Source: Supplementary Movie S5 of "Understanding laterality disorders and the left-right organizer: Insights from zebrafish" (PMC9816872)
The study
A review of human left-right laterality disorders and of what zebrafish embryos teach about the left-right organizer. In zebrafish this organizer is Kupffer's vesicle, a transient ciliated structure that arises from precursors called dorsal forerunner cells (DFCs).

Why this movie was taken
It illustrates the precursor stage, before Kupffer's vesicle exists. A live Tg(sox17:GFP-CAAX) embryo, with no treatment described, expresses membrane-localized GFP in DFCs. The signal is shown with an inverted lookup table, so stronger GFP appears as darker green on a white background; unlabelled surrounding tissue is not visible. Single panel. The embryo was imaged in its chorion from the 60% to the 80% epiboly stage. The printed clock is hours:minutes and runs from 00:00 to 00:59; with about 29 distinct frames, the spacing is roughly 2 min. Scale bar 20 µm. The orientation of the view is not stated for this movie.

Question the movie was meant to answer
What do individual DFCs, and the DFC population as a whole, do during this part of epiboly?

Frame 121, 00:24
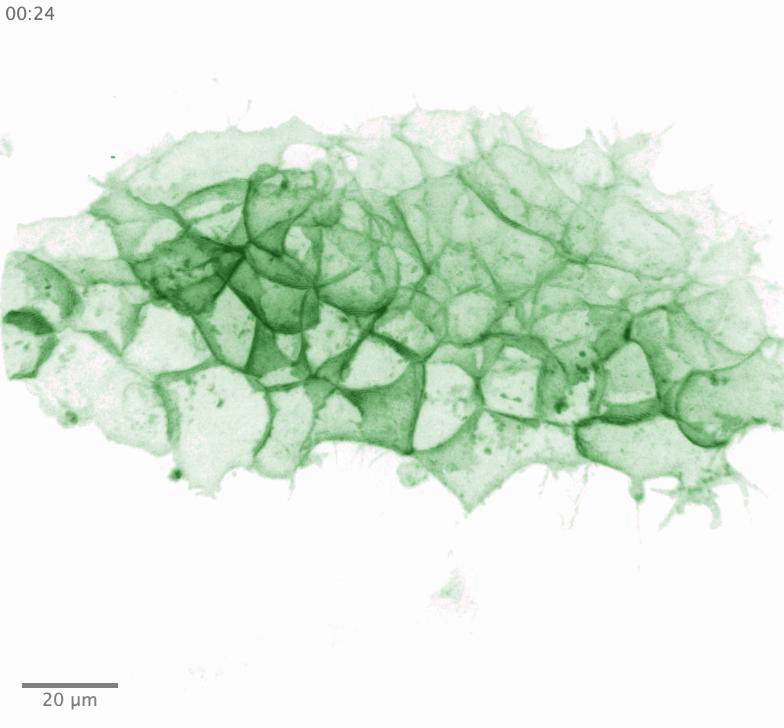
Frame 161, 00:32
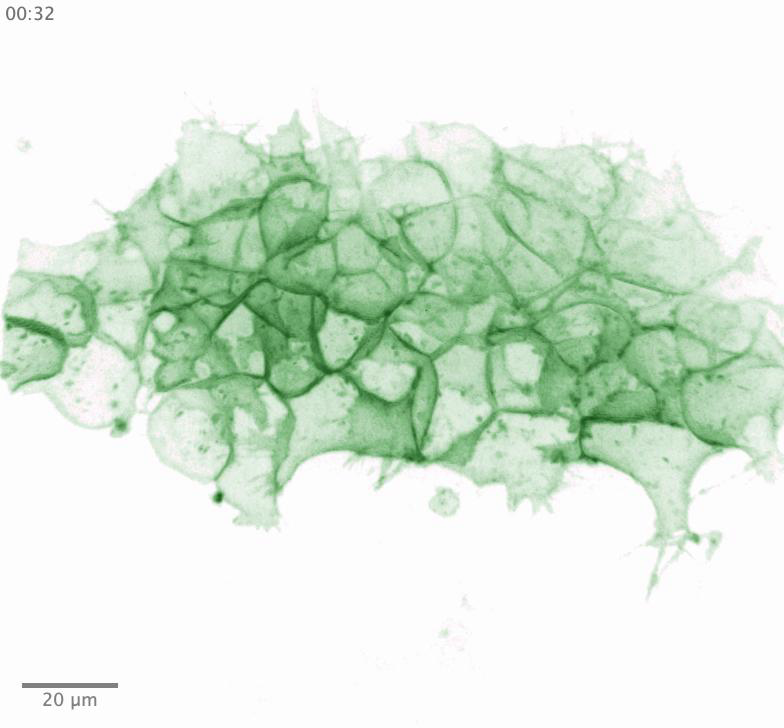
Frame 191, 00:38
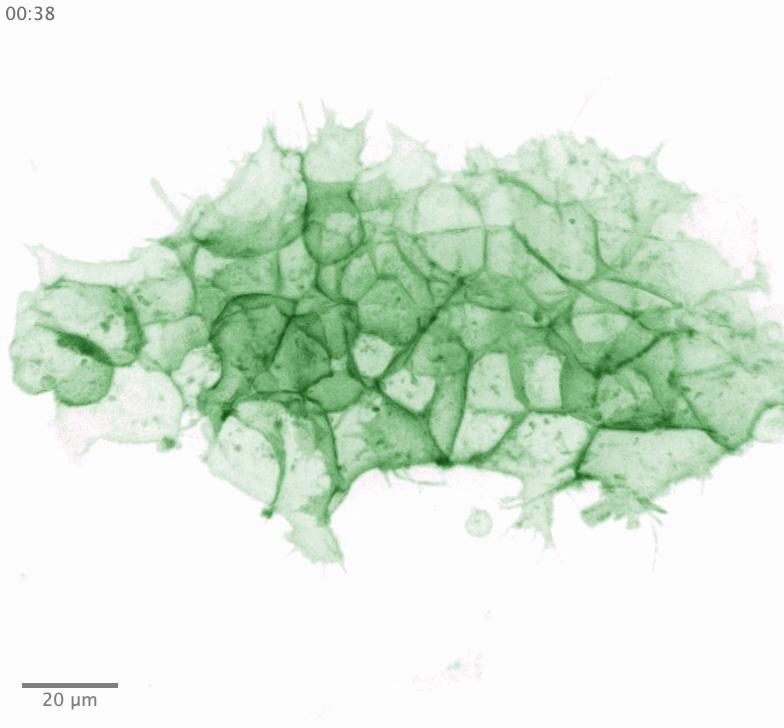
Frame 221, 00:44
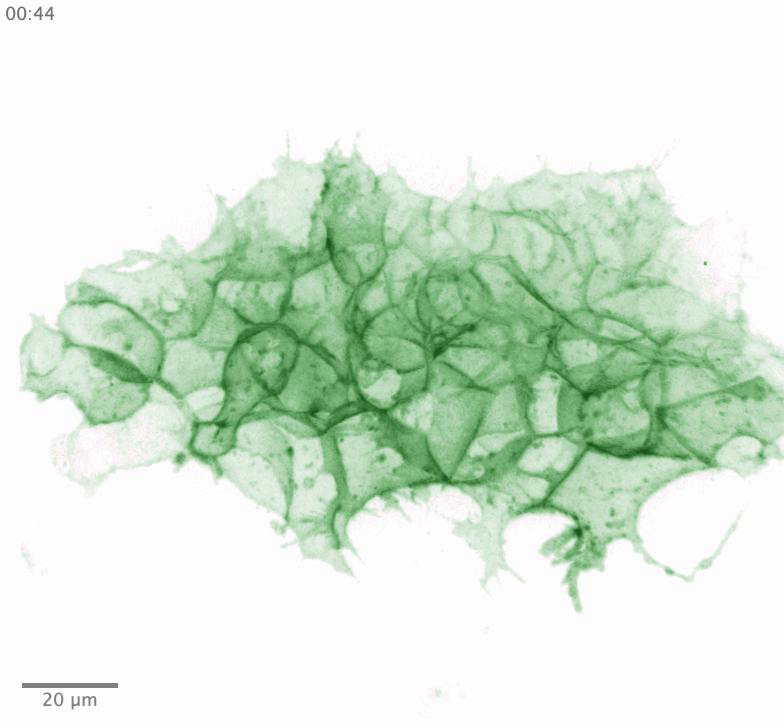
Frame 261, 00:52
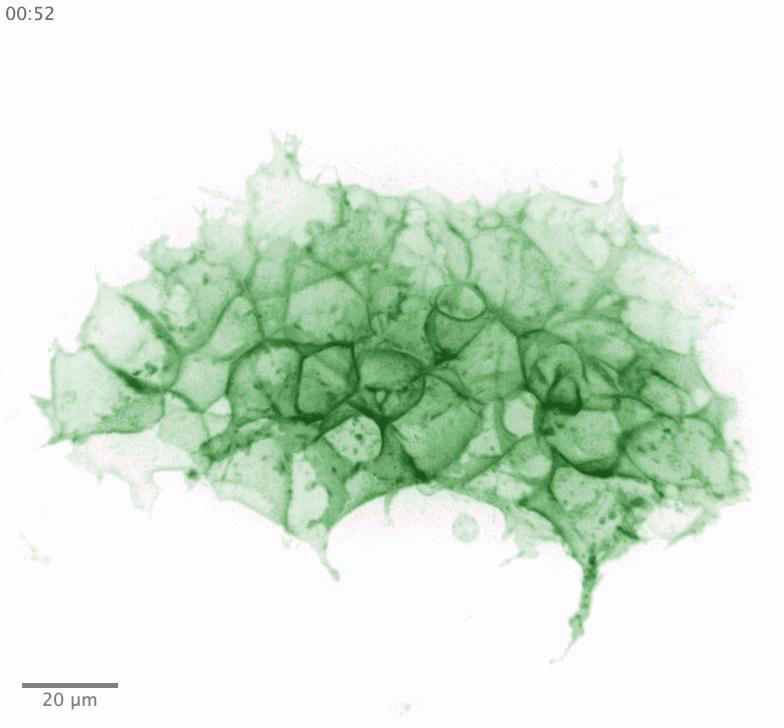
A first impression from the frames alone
Two released membrane pieces move at different speeds and in different directions. Seen: from about 00:26 to 00:41 the first fragment advances roughly 16 µm almost straight ahead. The round body advances only about 10 µm and shifts about 12 µm sideways, the way the early-converging flank travels. From about 00:41 to 00:54 the round body gains almost no forward distance, while the first fragment keeps moving until it nears the edge of view. My notes treated both as passive riders on the same spreading tissue. Unequal motion weakens that. Inference: the round body may stay tethered to DFCs by thin membrane, sit on a different layer (enveloping layer versus yolk syncytial layer), or lie where that tissue itself converges. If so, one piece reports tissue flow and the other reports the cluster.

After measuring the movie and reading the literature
Two shed cell pieces drift apart ahead of organ precursors
In one zebrafish embryo, two pieces of membrane shed ahead of the cells that build the left-right organizer moved at different speeds and in different directions, but a single unevenly stretching tissue sheet could explain this as well as separate carriers could.

What could not be tested comes first. The enveloping layer (EVL) and yolk syncytial layer (YSL) are unlabelled, the images are projected, and there is one embryo. So the tissue speed around each piece, which would settle the first reader's inference, cannot be measured. The test that could be run, whether one smooth flow is enough, came out mostly against separate carriers.

Dorsal forerunner cells (DFCs) are drawn vegetally partly because some hang from these layers by apical attachments (PMC8460252). Here two pieces come free ahead of the front. One is the point at the tip of the most advanced cell, parting at about 16-20 min; the other is a round body about 5.8 um wide, leaving a nearby focus at about 26 min.

Seen, in 1 of 1 pair: they move differently. From 26 to 42 min the fragment goes 17 um almost straight, the round body 10 um forward and 12 um sideways. Separation removes drift: from 34 to 54 min they part at 0.48 um/min forward and 0.54 um/min sideways. The late contrast is weaker than described. From 42 to 50 min both the round body and a third faint speck lose 1.7 um forward and everything moves left; the fragment also stops after 50 min, near the picture edge.

Untested: the cause. I first took the speck and round body as moving together, hence as sharing a layer. Finer measurement went against this: at 34-42 min the speck lags sideways by 0.33 um/min. Among DFC features in the cluster, 31% of pairs 16-24 um apart are as similar in speed, and 13-19% of pairs at 6-14 or 16-24 um apart separate at 0.77 um/min or more. A planar flow fits all four objects over 34-54 min within 0.07 um/min, though with only one degree of freedom; at 34-42 min it misses forward speeds by up to 0.21 um/min, which keeps separate carriers alive.

My reading is uneven stretch and convergence in one flow (about 45%), with different carriers next (35%). A tether to the cluster is less likely (10%): the gap grew from 2.7 to 10.8 um before shrinking again, and no clear strand shows, but clipped white background could hide one.

The source paper reports no released pieces. The nearest opened paper, PMC8460252, already shows detachment with the attachment's mark separating from the cell. Only this pair's relative motion is new. None of three later-stage movies can test it.

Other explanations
1. Different carriers (fragment on the EVL or its margin as attachment membrane; round body in a slower layer), about 35%.
For: the fragment was the point at the tip of the most advanced cell and broke off at about 16-20 min; PMC8460252 shows DFC apical attachments to EVL/YSL and a lost attachment's mark separating from the cell; forward speeds at 34-42 min are not linear with position.
Against: planar flow fits 34-54 min; the speck does not strictly follow the round body at 34-42 min (-0.33 um/min sideways); about 31% of DFC pairs 16-24 um apart stay as close in speed as speck and round body do, so their similarity is not evidence of one carrier.

2. Round body tethered to the DFC cluster, about 10%.
For: its sideways track resembles the focus; from about 40 to 54 min the forward gap no longer grows, falling from 10.8 to 6.5 um.
Against: from 26 to 40 min the gap grows from 2.7 to 10.8 um; no clear strand between body and front (control protrusions peak at about 13-21 grey against about 2). At 161, 171 and 191 the centre is 0.6-0.8 grey above the flanks, too little to decide near the bright front. Background is clipped to constant white, so a thin tether could be hidden.

3. Embryo drift or rigid rotation as the whole cause, about 5%. Drift explains the shared left turn, not pair separation.

4. Late round body is another object, about 5%. Size and look argue against.

5. EVL cells actively moving debris: untested, no paper opened.

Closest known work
NEAREST: PMC8460252 (opened in passages; Pulgar et al. 2021).
Same: DFCs hang from EVL/YSL by apical attachments, detach at variable times, and after one cell detaches the mark of its lost attachment separates from the cell; tracks show vegetal movement and convergence of EVL cells and DFCs.
Differs: the passages read do not describe free membrane pieces or compare two of them. What is left as new is only this one pair's relative motion.

PMC4958335 (opened in passages). Same: DFC blebs and other protrusions at the boundary. Differs: they retract; released bodies not in the passages read.

PMC9816872 (source, opened): summarises DFC-guiding migrasomes; the 5.8 um body is not shown to be one.

Search hits only, not opened: PMC3102083, PMC12912265, PMC8585776.

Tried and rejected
- My first draft preferred separate carriers because the round body and speck seemed to co-move. Withdrawn after a check: they differ by 0.33 um/min sideways at 34-42 min, DFC pairs are often as similar, and planar flow fits 34-54 min.
- Template tracking of the round body before frame 131 and during overlap (221-241): low scores, not used.
- Window phase correlation: noisy, partly locked to zero forward shift; used only for shared motion at 46-50 min.
- A distant speck as drift reference: automatic tracking returned nothing.
- Left diffuse patches: first usable to about 34 min, qualitative only; second too faint.
- Early speck centroids (151-161) contaminated by the fragment and dropped.
- The DFC-pair comparison passed a forward-backward check but its tracks lie in a projected, overlapping cluster, so some spread may be tracking error or depth.
- Searches for released DFC pieces, EVL phagocytosis and layer friction gave no closer paper.

